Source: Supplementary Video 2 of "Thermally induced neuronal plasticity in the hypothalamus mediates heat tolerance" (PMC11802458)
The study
The authors keep mice at 36 °C for weeks (heat acclimation) and ask whether neurons of the hypothalamic preoptic area change their activity, using brain-slice recordings, calcium imaging in freely moving mice, and body temperature measurements.

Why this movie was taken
It is the second of a pair from one LepR-Cre mouse; the first was taken before acclimation, this one after 30 days at 36 °C. Leptin receptor-expressing neurons of the anterior ventromedial preoptic area (VMPO) carry the calcium sensor GCaMP6f, whose fluorescence rises with calcium. They are filmed through an implanted 0.6 mm GRIN lens with a head-mounted miniature microscope. Single greyscale panel. The label at the top gives the ambient temperature: first 22 °C, then 36 °C. According to the methods, recordings were made at 20 Hz for 2 min per focal point, 36 °C recordings began 5 min after transfer to the heated chamber, and the two were merged, spatially filtered and motion corrected. Blue and red ovals are drawn by the authors around registered cells; the colours sort cells by comparison with the earlier recording. No clock or scale bar; playback speed not stated.

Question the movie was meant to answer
In a heat-acclimated mouse, does the calcium signal of individual VMPO LepR neurons differ between 22 °C and 36 °C, and in which cells?

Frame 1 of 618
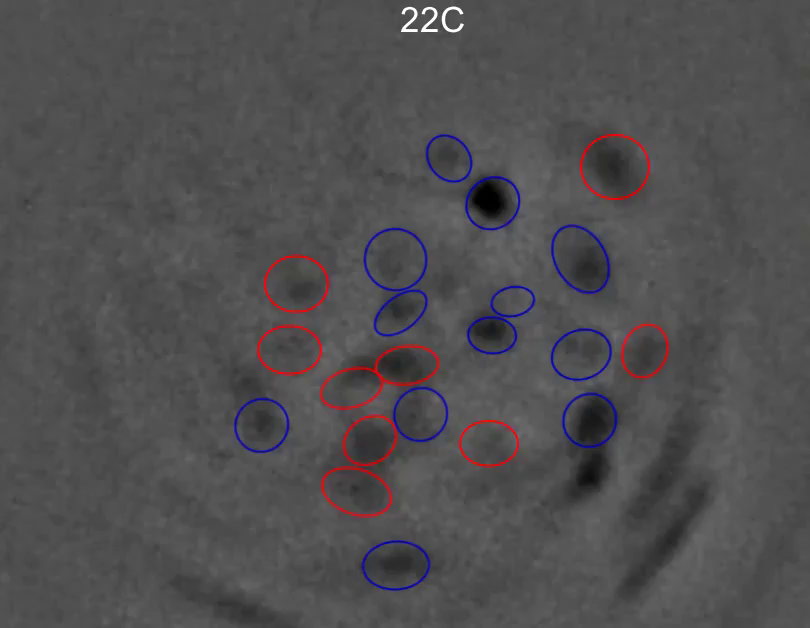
These are leptin receptor neurons of the anterior VMPO, a preoptic population that integrates warmth signals from the skin, relayed through the parabrachial nucleus, with local brain temperature. In other work, activating them lowers body temperature by suppressing heat production and promoting heat loss. When they fire, voltage-gated channels admit calcium and GCaMP6f brightens, so each soma's signal is a slow, indirect readout of spiking. After 30 days at 36 °C, the mouse is now at 22 °C, and the coming step back to heat asks which neurons still respond to warmth. Any change could come through skin input, deep brain warming or the cells' own excitability.

At 22 °C, no outlined neuron stands out as strongly active. Several somata sit well below the surrounding tissue, most strikingly one in the upper centre of the group and one toward its lower flank, while others barely differ from the background. Both of the authors' cell classes include dim members. If the processing shows fluorescence relative to an average across the merged recording, which the flat grey background suggests, these neurons hold less calcium now than they will at other times. Darkness therefore need not mean silence, and one frame cannot reveal tonic firing.

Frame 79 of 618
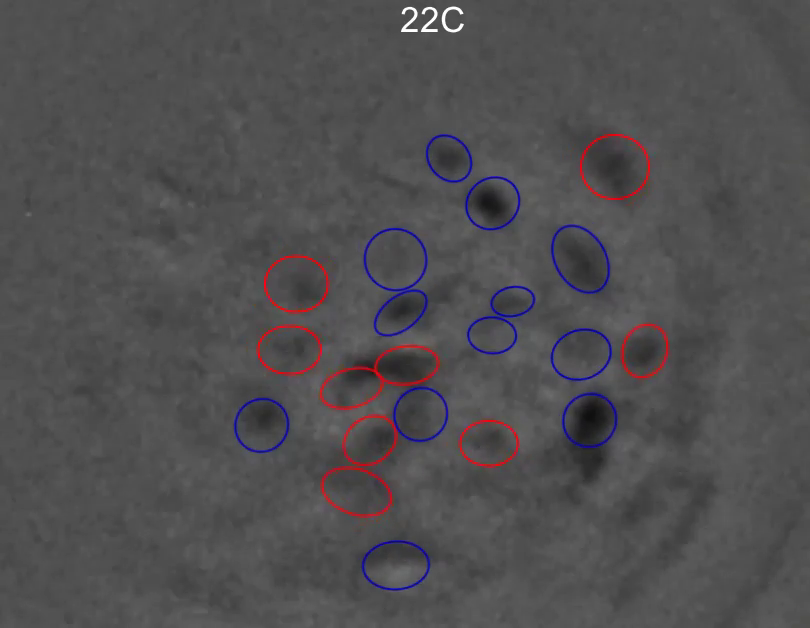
A few VMPO LepR neurons begin the 22 °C recording with low signal and settle upward, which probably reflects the start of filming more than a change in firing. The small neuron in the middle of the group reaches background within about 6 s if each half spans 2 min, overshoots, then relaxes. The isolated one at the lower edge rises almost to background over the same period. The dark upper-central neuron recovers only about half way within some 12 s. Most others, including the dark cell on the lower flank, hold steady.

In this mouse's pre-acclimation recording, the upper-central and lower-edge neurons also start dim and recover over a similar time. A repeat in the same cells is an unlikely coincidence for spontaneous firing, and dark patches outside the cells fade together with them here, so settling of tissue, focus or indicator signal is the better explanation. Late on, the lower-edge cell shows a dark and a bright edge side by side while streaks appear in the upper tissue; slight displacement therefore explains its final brightness better than calcium entry. Responses to 36 °C must exceed these effects.

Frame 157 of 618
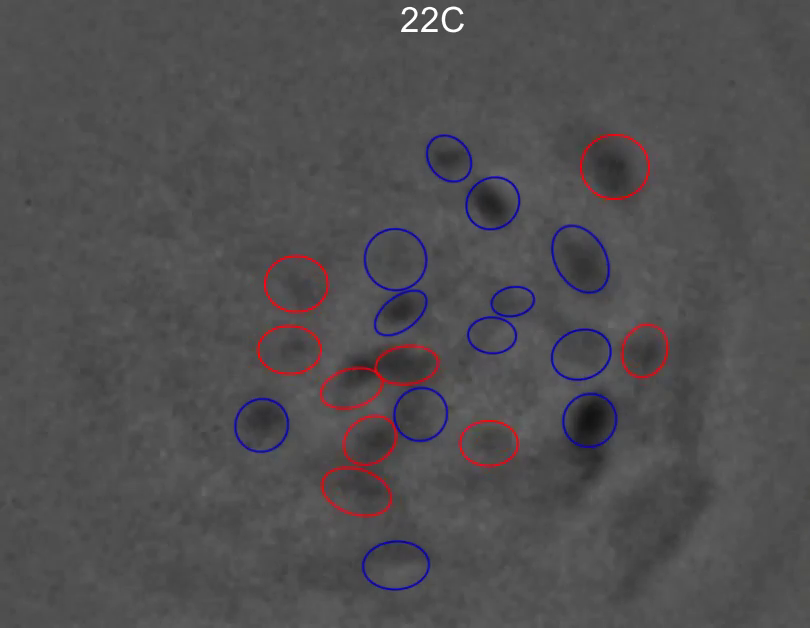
The VMPO LepR population stays in much the same state at 22 °C, with no neuron showing a clear, sustained calcium rise. The lower-flank cell remains the darkest, and the neurons near background stay there. The upper-central neuron becomes slightly less dark early on and then holds, a change too small to read as firing.

The isolated neuron at the lower edge stays near background, brightens slightly in the second half of the interval, then returns. That brightening coincides with the return of dark streaks in the upper tissue and a change in the shadow beside the lower-flank cell, and it again shows as a dark edge beside a bright one inside the outline. The same combination was present at the end of the previous interval. Tissue or focus movement, probably as the mouse moves, therefore explains it better than a burst of spikes.

The steadiness of most somata suggests little change in net drive at 22 °C, though constant tonic firing would look equally flat.

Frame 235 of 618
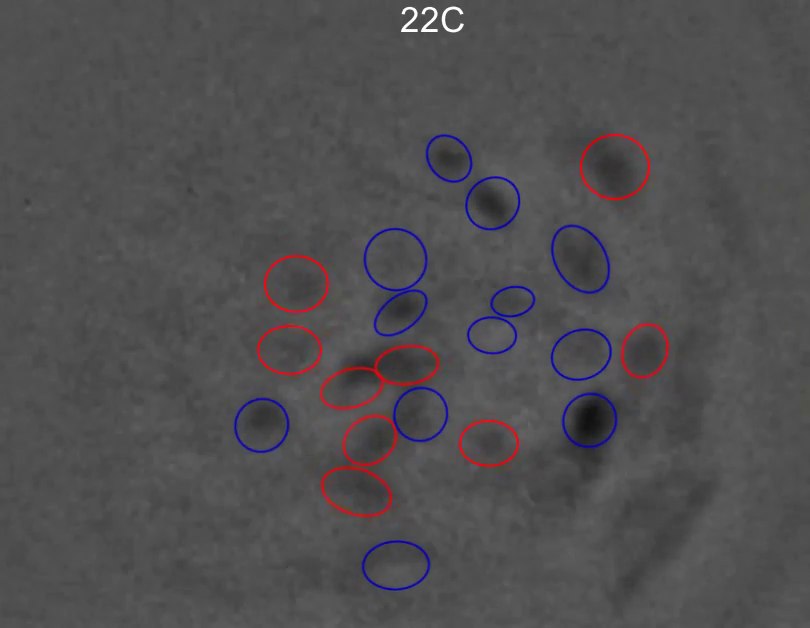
The VMPO LepR neurons still show no sustained change in calcium at 22 °C. The lower-flank cell remains much the darkest, the upper-central neuron stays dim, and the small central neurons hold near background. For a mouse, 22 °C is below thermoneutrality, and probably feels cooler still after a month at 36 °C. Low warmth input would therefore fit the lack of new activation, although steady tonic firing is not excluded.

The only disturbance is brief. Streaks reappear in the upper tissue, the shadow beside the lower-flank cell deepens, and the isolated lower-edge neuron brightens slightly, then all of these fade. This is the same combination as before, and its recurrence strengthens the case for brief tissue or focus movement rather than calcium entry in that neuron.

The dimmest somata keep their rank through the disturbance, so their low signal is a stable baseline against which a response to 36 °C can be judged.

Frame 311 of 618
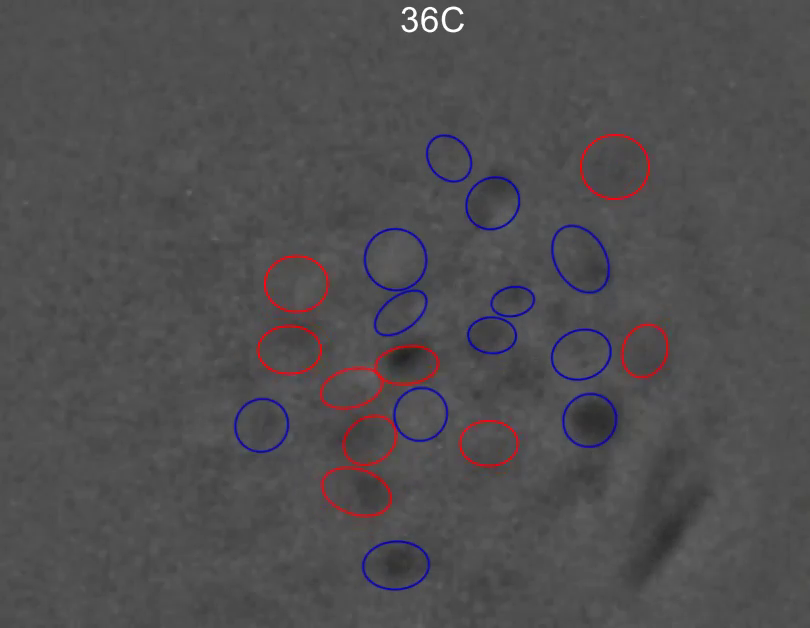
The ambient temperature is now 36 °C, and many VMPO LepR neurons hold more calcium than they did at 22 °C, where they had stayed flat until the switch. The upper pair, the large cell beside them and the elongated neuron left of centre rise to or near background. The lower-flank cell brightens only partly. This fits increased warmth drive, although brain warming or intrinsic firing could contribute. Because 36 °C filming began at least 5 min after transfer, the abrupt step is a join between recordings and says nothing about response speed.

The change is not uniform: the isolated lower-edge neuron and the lower of the two small central cells dim. These two also began the 22 °C recording dim, and the same two dip at this join in the mouse's pre-acclimation movie, so their dimming probably belongs to the start of filming and not to inhibition by heat. In the touching central pair, the dark spot moves and one cell brightens while its neighbour keeps its low signal. Shadows outside the cells also rearrange, so displacement or refocusing between recordings could account for part of the step. Persistent or fluctuating signals within this recording will be stronger evidence.

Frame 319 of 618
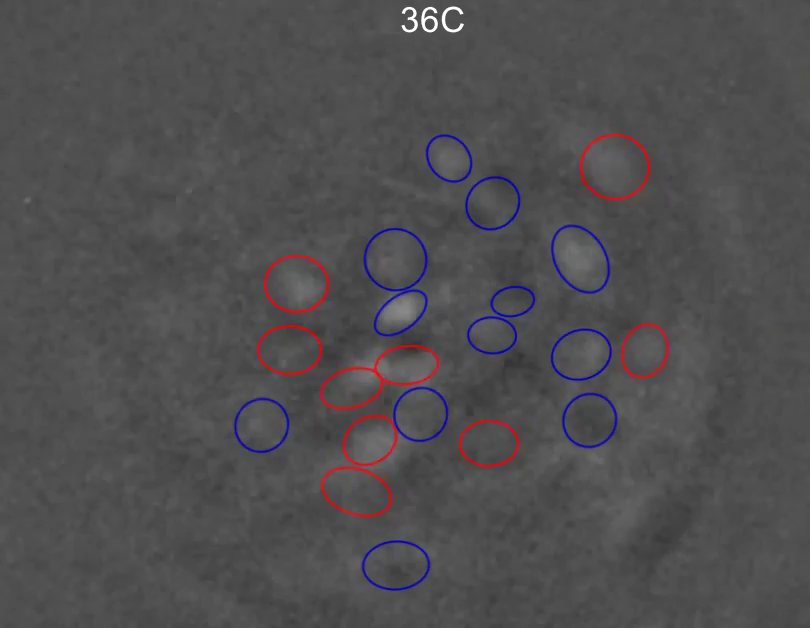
Many VMPO LepR neurons now gain calcium together within the 36 °C recording, so this rise is separate from the jump at the join. The elongated neuron left of centre leads, brightening steadily to well above background. The large oval cell on the upper right, the uppermost left cell and several cells of the lower-left cluster follow. The lower-flank neuron loses most of its darkness, and the dark member of the touching pair passes above background. Both author classes take part.

A shared burst of warmth-driven input is plausible, with uneven recruitment reflecting each cell's synaptic drive or excitability. If each half spans the full 2 min, the rise takes about 3 s, compatible with GCaMP6f following sustained firing. The mouse has already been in the heat for minutes, so this is an episode within steady warmth and not the onset of the response; in the pre-acclimation movie many of the same neurons also brighten together about 10 s into the 36 °C segment.

The streak outside the cells fades and diffuse brightness appears around them, so focus movement or out-of-focus fluorescence may contribute. The lower-edge neuron and the lower small central cell also lose the darkness they had at the join, as they did at the start of the 22 °C recording, which fits settling after filming begins.

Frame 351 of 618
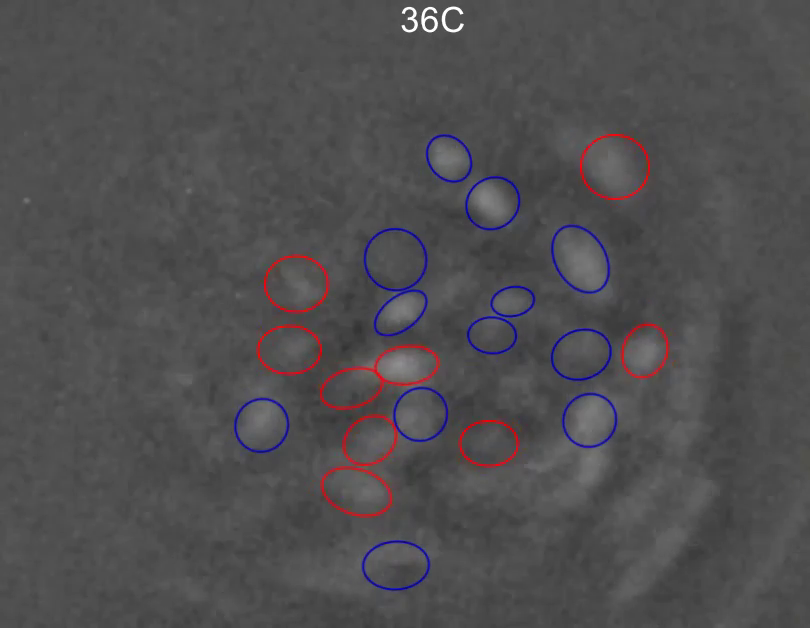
At 36 °C, activity in the VMPO LepR population now passes between neurons rather than rising and falling as one. The elongated neuron peaks early, then falls to a lower but still raised level, while the uppermost left cell and the upper cell of the lower-left cluster also dim. Meanwhile the right-hand member of the touching pair climbs steadily to become one of the brightest, and the lower cell of the upper pair rises more gradually. The outermost left neuron and the round one low on the right flank brighten mainly at the end. Both author classes include risers and fallers.

This staggering weakens my shared-burst explanation: sustained warmth drive probably meets different local input, adaptation and excitability in each cell. If each half spans 2 min, the elongated cell's fall takes several seconds, slower than GCaMP6f's own decay, suggesting that firing subsides. Curved bands appear in the tissue beyond the right flank, so displacement remains a concern, especially for the late-brightening neuron beside them; it explains the opposite changes among central neighbours less well.

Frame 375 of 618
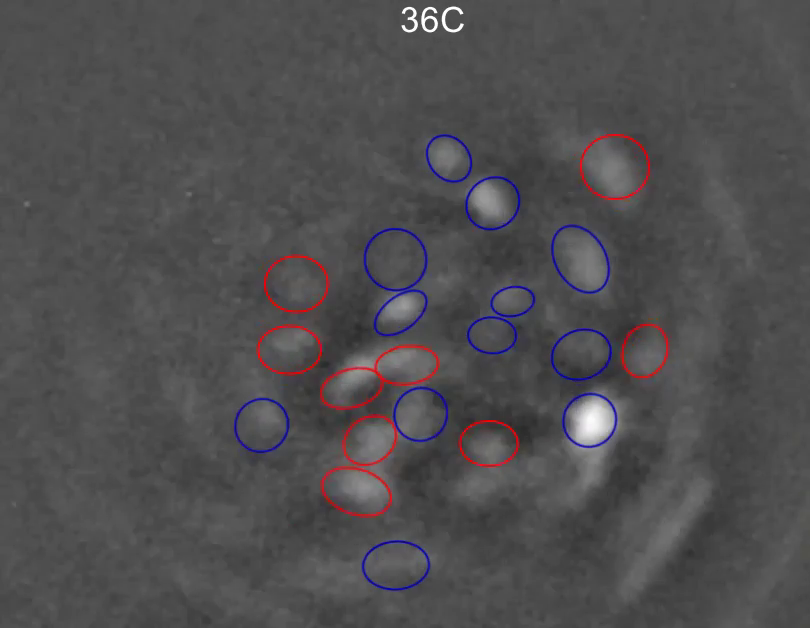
At 36 °C, one VMPO LepR neuron becomes far more active than its neighbours while several others gain calcium more modestly. The round cell low on the right flank, after a brief pause, brightens progressively and becomes the brightest in the field. If each half spans 2 min, this takes roughly 6 s, far slower than GCaMP6f's own rise, so calcium is probably building up during sustained or accelerating firing. The signal is centred in the soma and the adjacent outer-flank neuron dims, so displacement alone explains this cell's brightening poorly. The streak below could be a process, but it was visible before the rise.

The lower cell of the upper pair, the elongated neuron and the lower-left cluster rise over the same seconds. The outermost left neuron brightens and fades again before the end, and the left member of the touching pair brightens as its partner weakens, though a bright patch beyond its outline could be another source. This looks like another shared episode with unequal recruitment, in which common input meets cells of different excitability. However, contrast in the tissue outside the cells strengthens with it, so surrounding labelled processes, out-of-focus fluorescence or focus change probably add to the weaker rises.

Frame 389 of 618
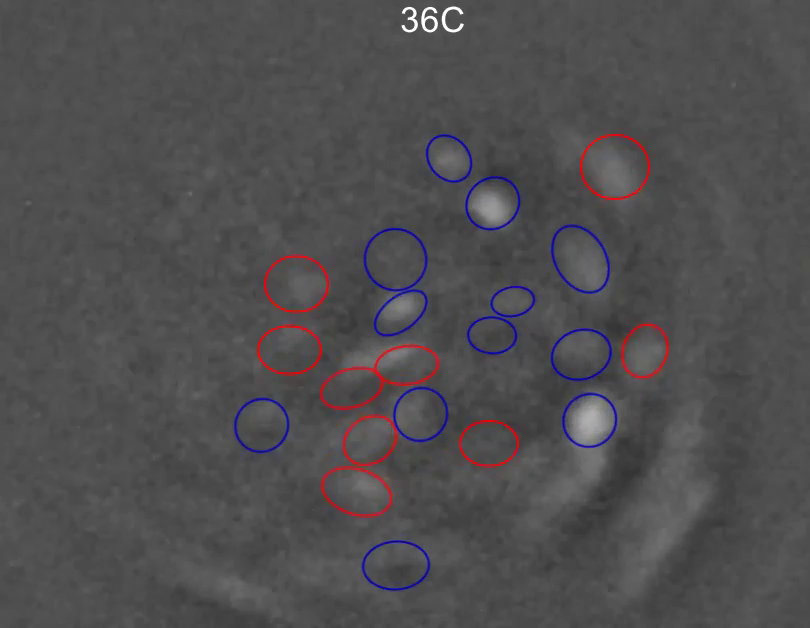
The shared episode now subsides: most VMPO LepR neurons lose calcium together although warmth continues, so their firing probably waxes and wanes and does not simply track ambient temperature. The round neuron low on the right flank falls from its peak, then begins to level off while still the brightest. If each half spans 2 min, most of this drop takes about 4 s, longer than GCaMP6f usually needs to decay, so firing probably slows without stopping, perhaps through spike-frequency adaptation or weakening input.

The neuron between it and the lower-left cluster brightens briefly, then returns to background. The touching pair, the lower-left cluster, the elongated neuron and the large oval cell also fade, whereas the lower cell of the upper pair stays high and the outer-flank neuron recovers, at least briefly. So broad a decline fits a drop in common drive, with the lower cell of the upper pair held up by its own input or excitability. Still, contrast in the tissue outside the cells weakens at the same time, and bands beyond the lower right shift and broaden, so focus movement or out-of-focus fluorescence may exaggerate the fall. The streak below the round cell now merges into one of these bands, making tissue a better explanation than the process I suggested.

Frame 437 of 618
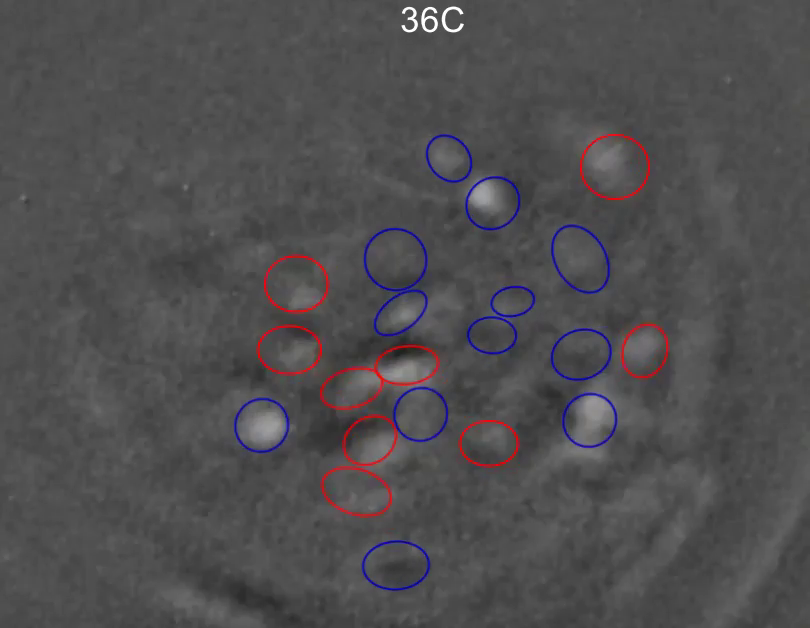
Many VMPO LepR neurons enter another shared active phase while warmth continues, and two on opposite flanks dominate it. The round cell low on the right flank first drifts down, then surges within about 5 s, if each half spans 2 min, to a second, higher peak. The outermost left neuron leaves background in the same seconds but keeps climbing in steps for about 10 s, so its calcium outlasts the round cell's and implies continued spiking. The elongated neuron, the large oval cell, the upper cell of the lower-left cluster and the touching pair gain calcium more briefly at the same time; the large oval cell then fades to near background.

The repeat peak makes lasting adaptation an incomplete explanation for the round cell's earlier fall; intermittent bursts, from fluctuating shared input or intrinsic excitability, fit better. The different time courses on the two flanks suggest that each cell shapes the common drive.

The round cell ends below its starting level, but two of its sharpest drops coincide with abrupt shifts of the whole field. Dark and bright edges also appear side by side in the touching pair and the lower-left cluster at the end. Part of that late fall could therefore be displacement, and I would not read the late changes in the central cells as firing.

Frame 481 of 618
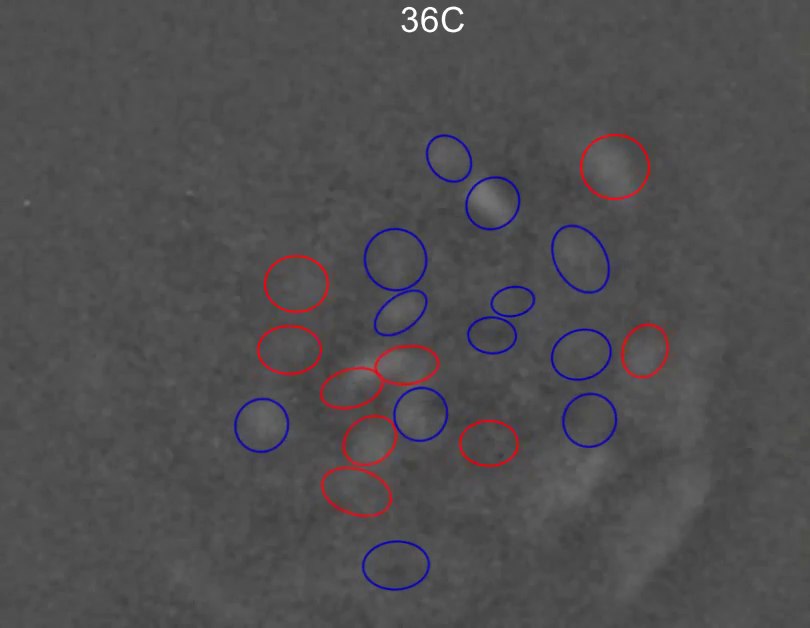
The shared active phase ends without any drop in ambient temperature, and most VMPO LepR neurons lose calcium. If each half spans 2 min, the outermost left neuron loses more than half of its signal in about 3 s, then recovers partly and briefly; the round cell low on the right flank declines in steps over about 16 s to near background. The elongated neuron also sinks almost to background. Falling together adds to the case for shared input, but the different decay rates suggest each cell's own excitability or local inhibition shapes how its firing ends.

The dark edges in the touching pair vanish and return twice before the end, supporting displacement there. The top of the outermost left neuron's recovery coincides with one of these returns, so only its slower climb beforehand is likely to be calcium. The round cell does not regain its brightness when the edges return, so movement alone explains its fall poorly.

The lower cell of the upper pair loses about a third of its signal but stays among the brightest, and the uppermost right neuron remains raised despite a late dip. These probably fire more persistently in the heat, while others are active intermittently.

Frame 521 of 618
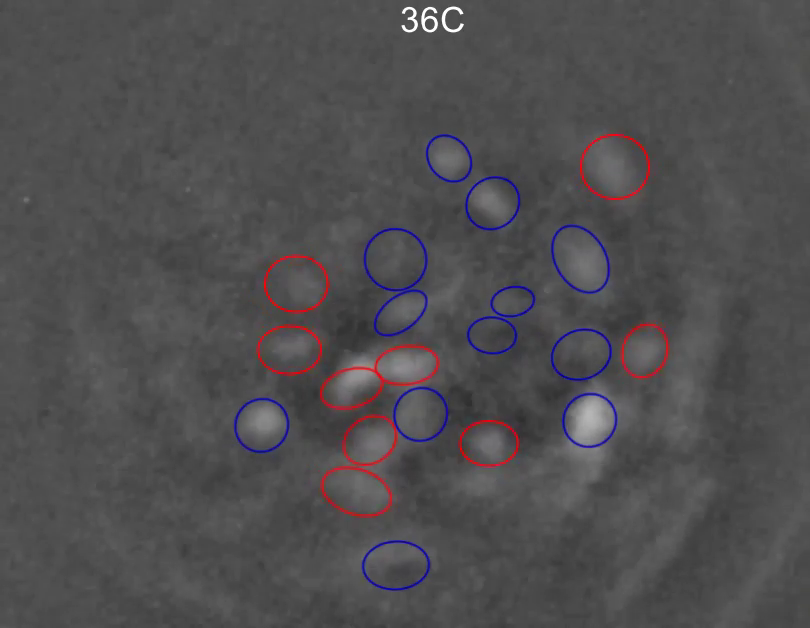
Many VMPO LepR neurons enter another active phase together while the heat stays on, after a quiet spell of several seconds. The neuron between the round right-flank cell and the lower-left cluster brightens first, slips back slightly, then rises again. Within about 5 s, if each half spans 2 min, the round cell climbs from near background to become the brightest, and the outermost left neuron, the large oval cell and the touching pair also gain calcium. Both author classes take part, while the two small central cells stay nearly flat and the lower cell of the upper pair holds or dims slightly.

This supports intermittent shared drive, perhaps fluctuating warmth input, reaching cells of unequal excitability. The flank cells' renewed coincidence looks like part of wider recruitment, not a private link. Diffuse brightness and curved bands also strengthen, so displacement or out-of-focus fluorescence may inflate the weaker rises, and much of the left touching cell's signal lies at or beyond its outline. The round cell's compact surge is the strongest evidence for renewed firing.

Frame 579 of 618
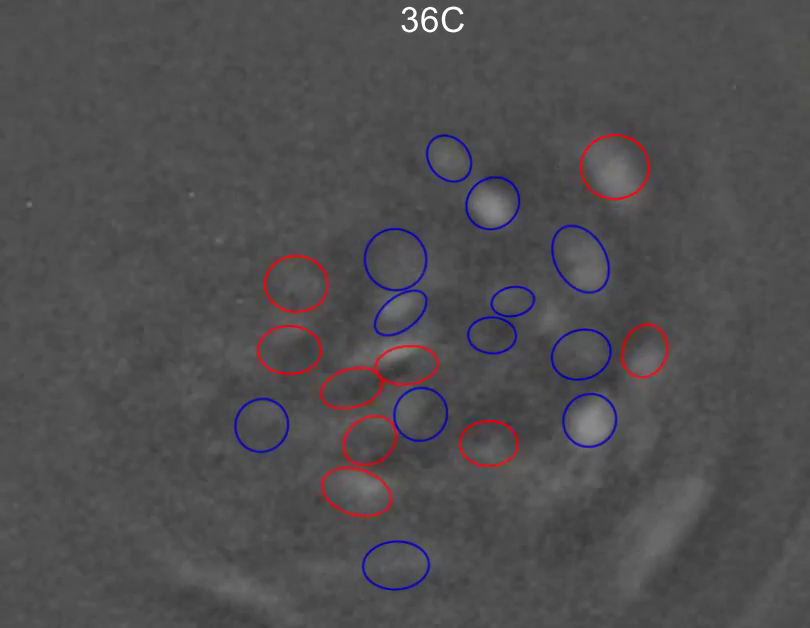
The shared active phase breaks up cell by cell while the heat stays on, leaving a few VMPO LepR neurons with sustained high calcium. The left member of the touching pair and the neuron between the cluster and the round right-flank cell fade first, within about 7 s if each half spans 2 min. The outermost left neuron declines over roughly 15 s to near background. The round cell falls from its peak but stays bright, so its firing probably slows rather than stops.

Meanwhile, the uppermost right neuron and the lower cell of the upper pair gradually brighten, supporting persistent heat-related firing there. Their opposite course argues against a general loss of warmth drive; local inhibition or unequal adaptation could separate these cells from the faders.

At the end, paired dark and bright edges return in the touching pair as curved bands strengthen below the group. Displacement therefore makes the lowest cluster cell's late brightening, and its neighbours' abrupt dimming, unreliable as changes in firing.

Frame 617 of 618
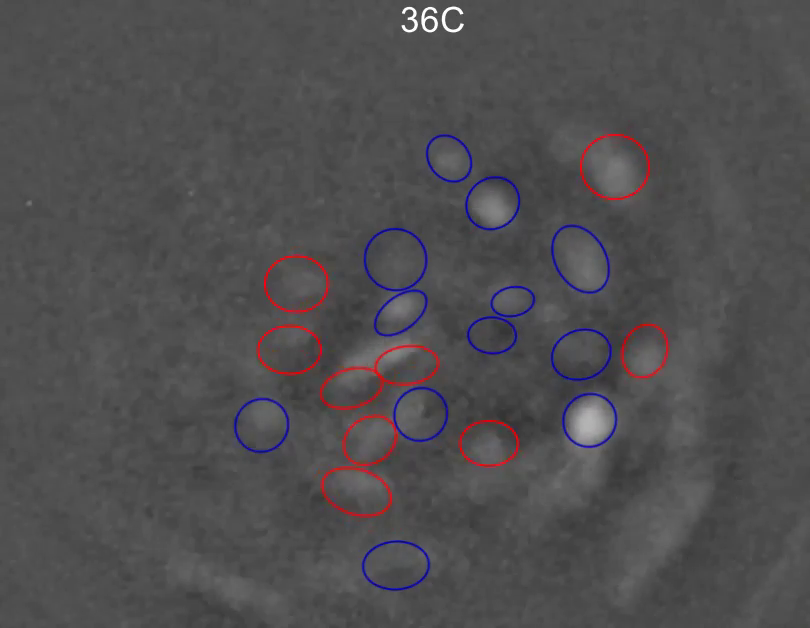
The round VMPO LepR neuron low on the right flank enters another active phase in unchanged heat, so slowed firing was only a pause. It loses nearly half of its signal, then climbs in two steps, with a brief relapse between them, to the brightest in the field over about 10 s if each half spans 2 min, implying sustained or repeated spiking. The streak below it is already strong during the dip, so the soma's rise is not simply tissue brightness spilling in. Intermittent input or intrinsic burst-like firing remain possible causes.

The uppermost right neuron and the lower cell of the upper pair stay bright, fitting persistent firing. The lower small central cell remains quiet, while the upper one is modestly above its 22 °C level. The touching pair's edges vanish and partly return, again suggesting displacement.

Overall, most outlined neurons hold more calcium at 36 °C than at 22 °C, with persistent, intermittent and unresponsive cells intermingled. In the same mouse's pre-acclimation movie, most outlined neurons rose only in brief shared episodes in the heat and then returned to their 22 °C level. The sustained elevation therefore fits a change with acclimation, although two sessions in one animal may also differ in focus, and the movies cannot separate skin input, brain warming and altered excitability.

